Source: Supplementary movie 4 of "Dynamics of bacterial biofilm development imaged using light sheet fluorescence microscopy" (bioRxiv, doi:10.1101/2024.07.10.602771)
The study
The authors grow bacterial biofilms on the inner wall of a transparent FEP tube (inner diameter 300 µm) at 37 °C under slow medium flow, and film them by light sheet microscopy. They study Staphylococcus aureus and Pseudomonas aeruginosa, alone and together.

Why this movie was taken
It is one of two mixed-species movies that differ in starting ratio. Here P. aeruginosa was inoculated at OD600 0.05 and S. aureus at 0.01. P. aeruginosa is green (msfGFP, induced by 3-methylbenzoate); S. aureus is orange (mCherry2-L from the capA promoter, brighter in metabolically active cells). Unattached cells were washed off after 4 h. Single panel, one image every 30 min for 40 h; printed clock runs from 1 h to 39 h in the frames supplied, its zero not stated. The acquisition area was about 373 µm wide; no scale bar is seen.

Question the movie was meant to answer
How do the amount and arrangement of each species change over time at this starting ratio?

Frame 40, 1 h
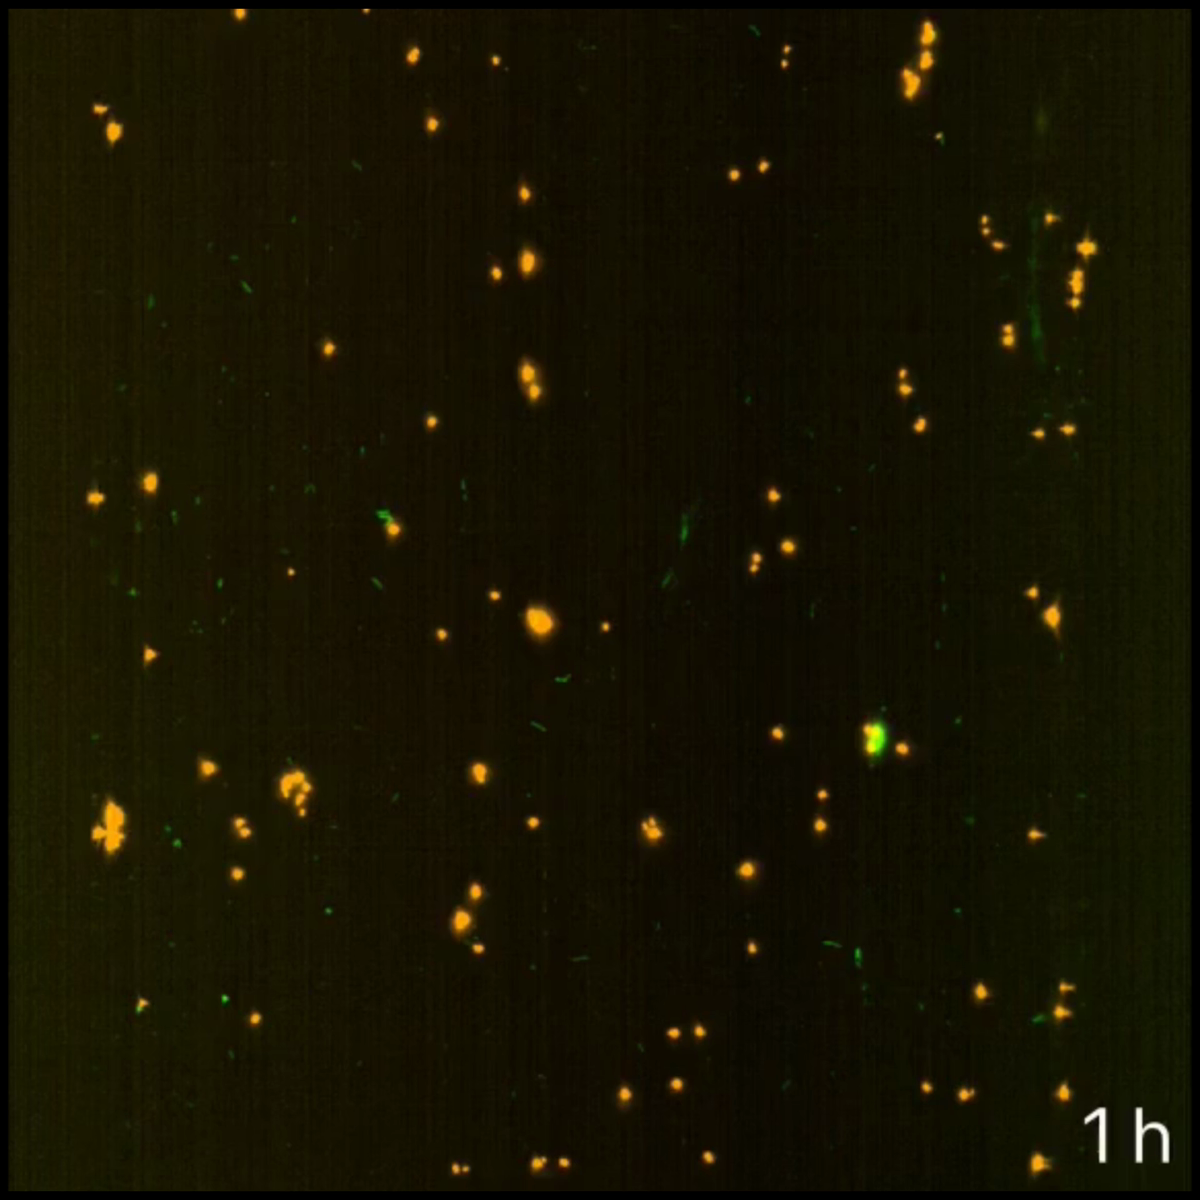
Two pathogens are founding a shared biofilm on the tube wall, where slow flow brings nutrients and carries off cells that do not hold on. Staphylococcus aureus is a non-motile coccus whose daughters tend to stay together after division, so an attached founder typically grows into a compact cluster. Pseudomonas aeruginosa is a motile rod with a flagellum and type IV pili; it can explore surfaces, build matrix and, in other co-cultures, suppress S. aureus with secreted quinolones, phenazines and proteases. The experiment asks whether its fivefold head start in inoculum OD lets it dominate, and how the two species arrange themselves.

At 1 h, the wall is sparsely colonised and mostly bare. S. aureus sits as scattered single spots, pairs and a few clumps, its strong capA reporter suggesting metabolically active cells; the clumps may have arrived as aggregates or grown during attachment. P. aeruginosa appears mainly as faint, dispersed rods, but it has also founded two looser groups: a dim strand running along the tube edge beside several S. aureus founders, and a small diffuse patch near the centre. Its higher inoculum has not produced a dominant signal, though msfGFP may still be accumulating after induction, so dimness need not mean few cells. The species are largely separate, but one bright P. aeruginosa patch directly abuts S. aureus, showing that contact between them already exists.

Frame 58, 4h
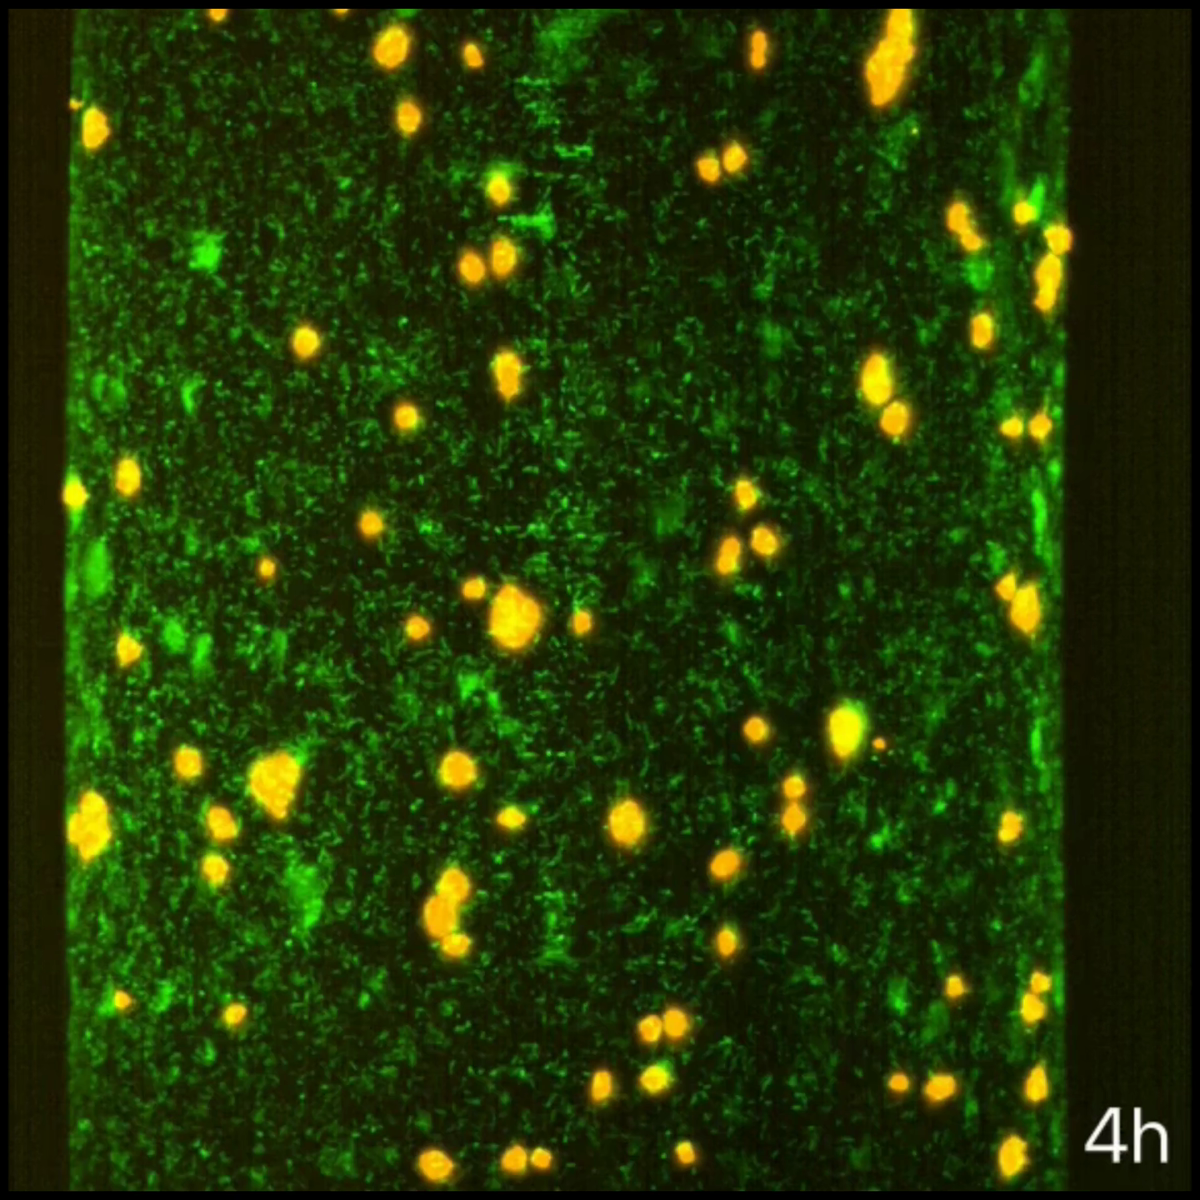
The two species are now building the community in different ways. S. aureus grows in place: nearly the same founders persist, and their total area rises about fourfold, from roughly 1,800 to 7,000 µm². Most become rounded clusters, neighbours fuse, and the loose clump has filled in, as expected when divided cocci stay together. The founder that had P. aeruginosa beside it at 1 h also enlarged, so contact has not visibly stopped growth there.

P. aeruginosa comes into view as a steep ramp. Only a few rods show until about 2 h, faint rods and patches appear across the wall around 3 h, and the signal then roughly doubles with each half-hour image until 4 h, making a carpet of separate rods with denser patches. Countable cells jump more than sevenfold within one image at 3 h, far too fast for division, but faint ones came first. Probably many attached cells crossed detection as msfGFP accumulated, with division and new attachment adding to it. About half the brightest cells are not found in the same place one image later, so part of this carpet is probably moving or exchanging with the flow. Overlap of msfGFP with the S. aureus clusters does not prove invasion.

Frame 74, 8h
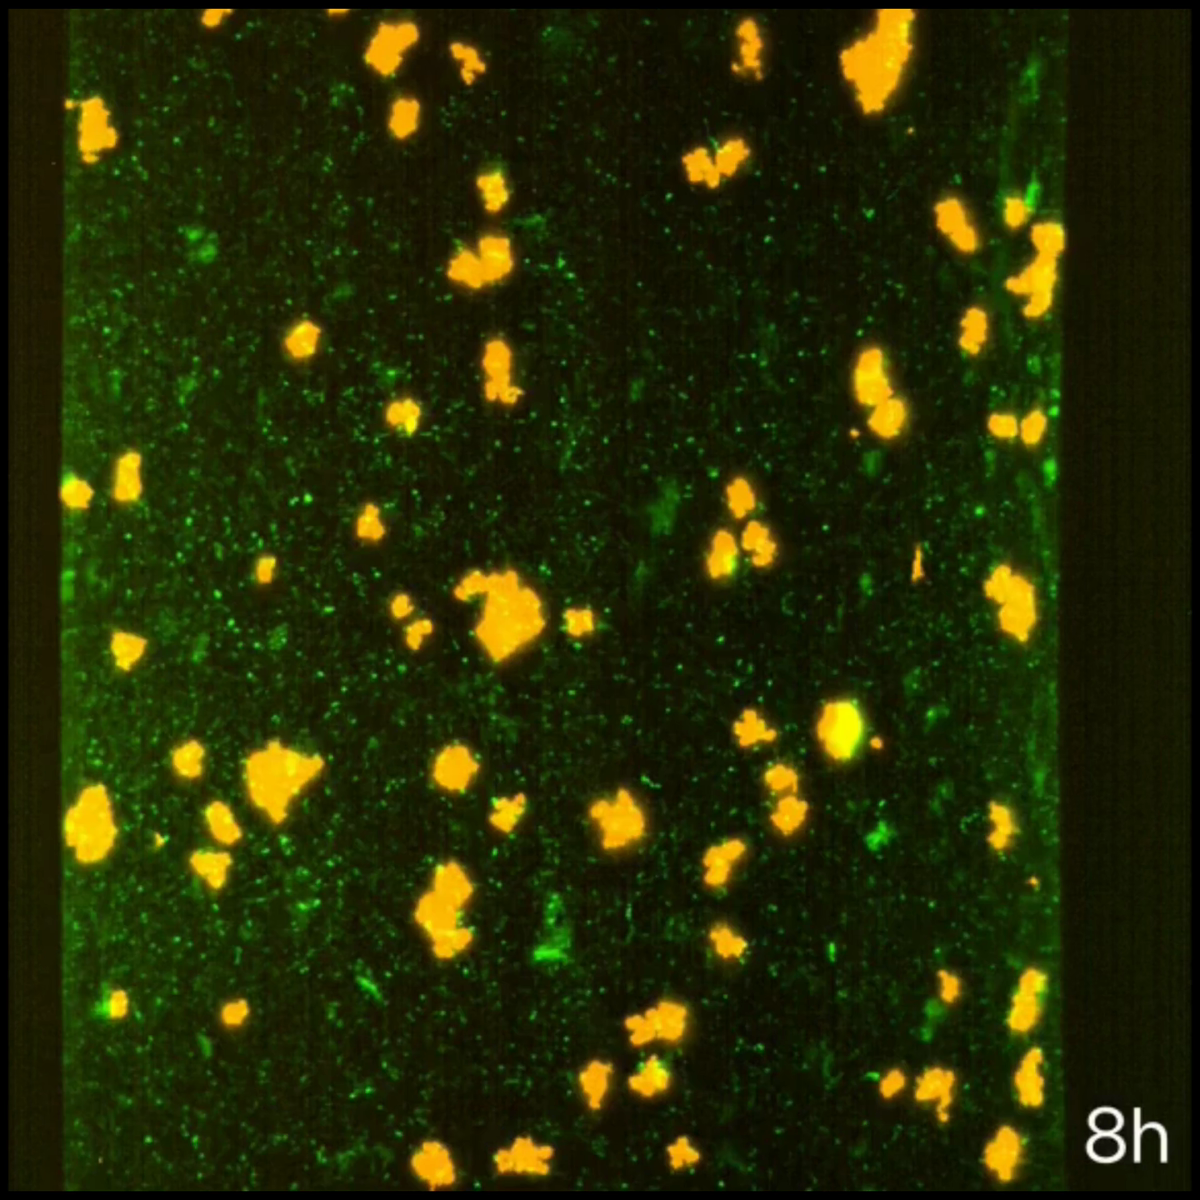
The P. aeruginosa carpet peaks and then thins, while S. aureus holds its sites and keeps expanding. P. aeruginosa signal is highest at 5–6 h, then falls steadily over the following images to about a quarter by 8 h, when countable cells on the open wall are down to about a third. Many dense patches dim or shrink where they stand, though several persist. The carpet is also restless: only about 40% of its bright cells are in the same place half an hour later, where chance alone would give roughly 15%. Cells are probably crawling, leaving and being replaced, and the balance now tips toward leaving; a fall in msfGFP, whose maturation needs oxygen, could add to the dimming. In other co-cultures, S. aureus secretions push P. aeruginosa from rafts into single-cell exploratory motility (PMC6910820), which may apply here.

S. aureus area grows by about 40% from 4 h. Its clusters lose their smooth outlines and become lobed over successive images from about 6 h, probably as daughters push outward; one small cluster splits, and another joins its large neighbour as a curved arm between 6 and 7 h. msfGFP overlap with most clusters fades along with the carpet, which argues against invasion; a few keep P. aeruginosa on their flanks.

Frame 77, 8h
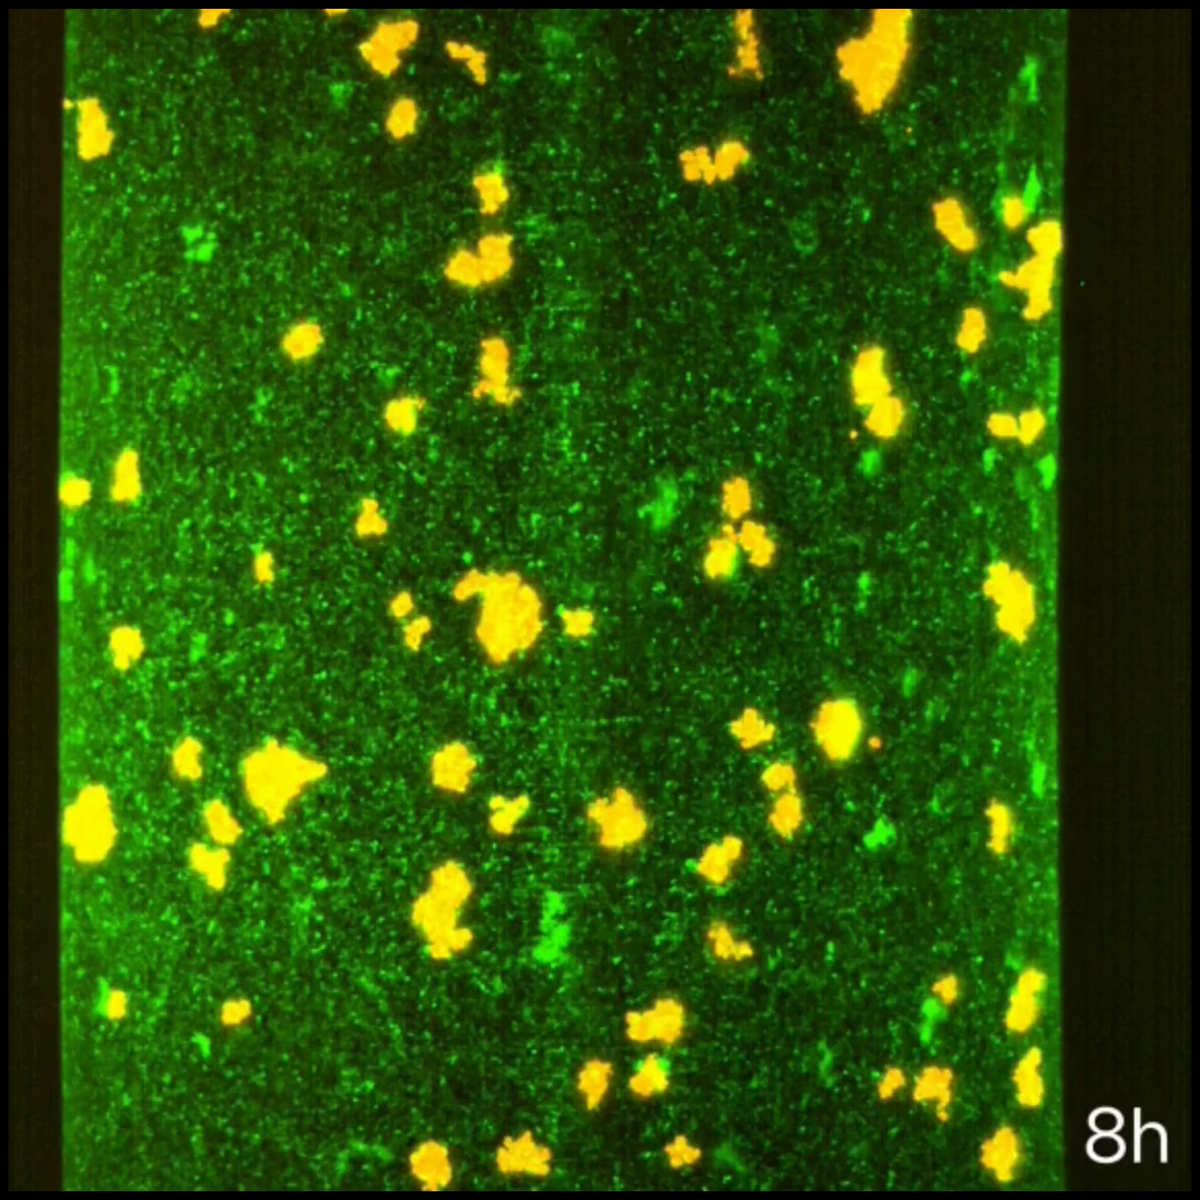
P. aeruginosa signal floods the wall within a single image, while S. aureus barely changes. Most of the rise is a diffuse glow spread over the whole lumen-facing wall, about sixfold in the darkest gaps but only a little over twofold in the anchored patches, and brightest along one side of the tube. On top of it, more short rods and dots become visible. At 37 °C P. aeruginosa could divide about once in this interval, so growth cannot explain the jump. S. aureus mCherry2 is unchanged, so a general change in focus is unlikely. The glow could come from unattached P. aeruginosa passing through or just outside the focal plane, or from a change in how msfGFP was excited or displayed. Only about half the cells that were bright before are still in place, as expected of a mobile carpet.

S. aureus clusters keep their sites and nearly their size, with small edge rearrangements. Two neighbours near the tube edge now touch, while a thin fragment and a few tiny specks disappear, probably washed away. msfGFP over the clusters rises with the general glow, consistent with overlap; nothing shows invasion or killing.

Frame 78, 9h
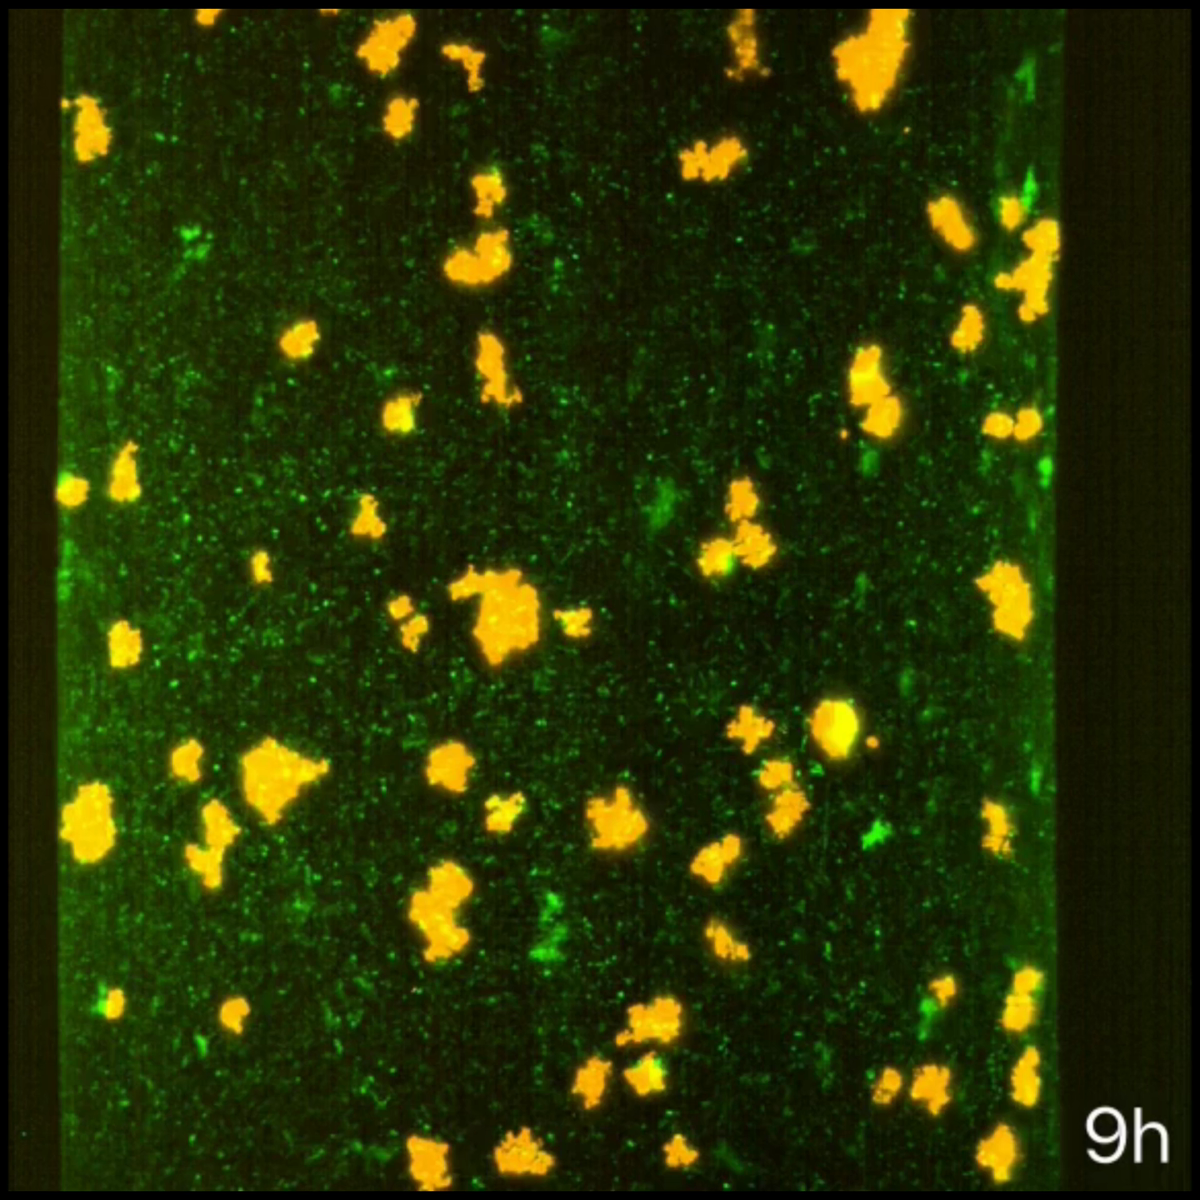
P. aeruginosa loses nearly all of the signal it had just gained, so the surge was a pulse confined to one image. Open-wall signal and patch brightness fall most of the way back to their level at the previous 8 h view, which fits a passing crowd of unattached cells or a brief change in msfGFP detection better than settlement followed by mass detachment. The larger patches stay in place, only dimmer. The single cells do not: only about one bright cell in five is found at the same spot, against roughly one in ten expected by chance, so the fine carpet is still being exchanged or is crawling while the patches stay anchored.

S. aureus clusters stay anchored and are only about 6% larger than at the earlier 8 h view. They rearrange locally: two neighbours left of centre join into one body, and in a trio the upper cluster now meets the one below, probably as daughters push outward. The pair near the opposite tube edge separates slightly, so its earlier contact was not a stable fusion. msfGFP over the clusters falls with the carpet, again favouring overlap over invasion.

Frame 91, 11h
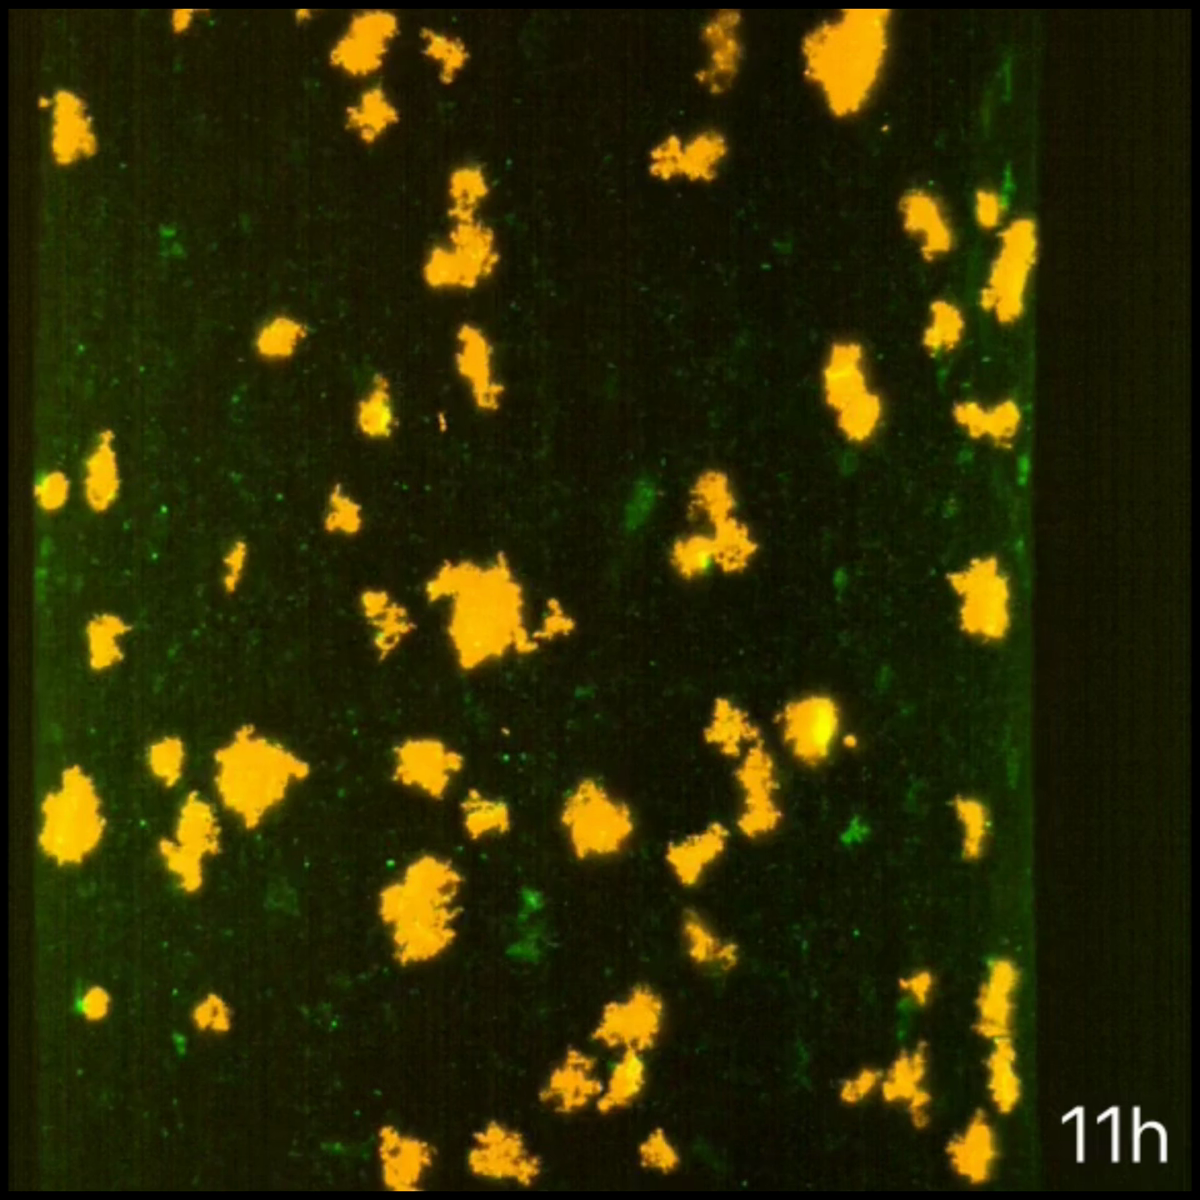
P. aeruginosa keeps fading while S. aureus goes on expanding and knits neighbouring clusters together. The P. aeruginosa dots thin over successive images, mostly by 10 h, so this looks like a sustained decline. Larger patches stay in place but lose about half their signal, implying lower msfGFP per cell, perhaps from falling oxygen or induction. Single dots almost vanish; loosely held cells may also be leaving, or merely dropping below detection. The loss is field-wide rather than centred on S. aureus, which argues against contact killing. A few S. aureus clusters keep localised P. aeruginosa overlap, so some close associations outlast the carpet.

S. aureus area increases by about a quarter in these two hours, at least as fast as between 4 and 8 h, and its capA reporter is still brightening, so the clusters are active; some of the gain may be brighter margins crossing detection. Edges become ragged as small lobes extend, probably by division at the margin. Several neighbours merge: the trio is now one body, the small pair below it has fused, and the largest central cluster has nearly bridged to its satellite. The pair near the tube edge has rejoined, so its separation at 9 h was temporary.

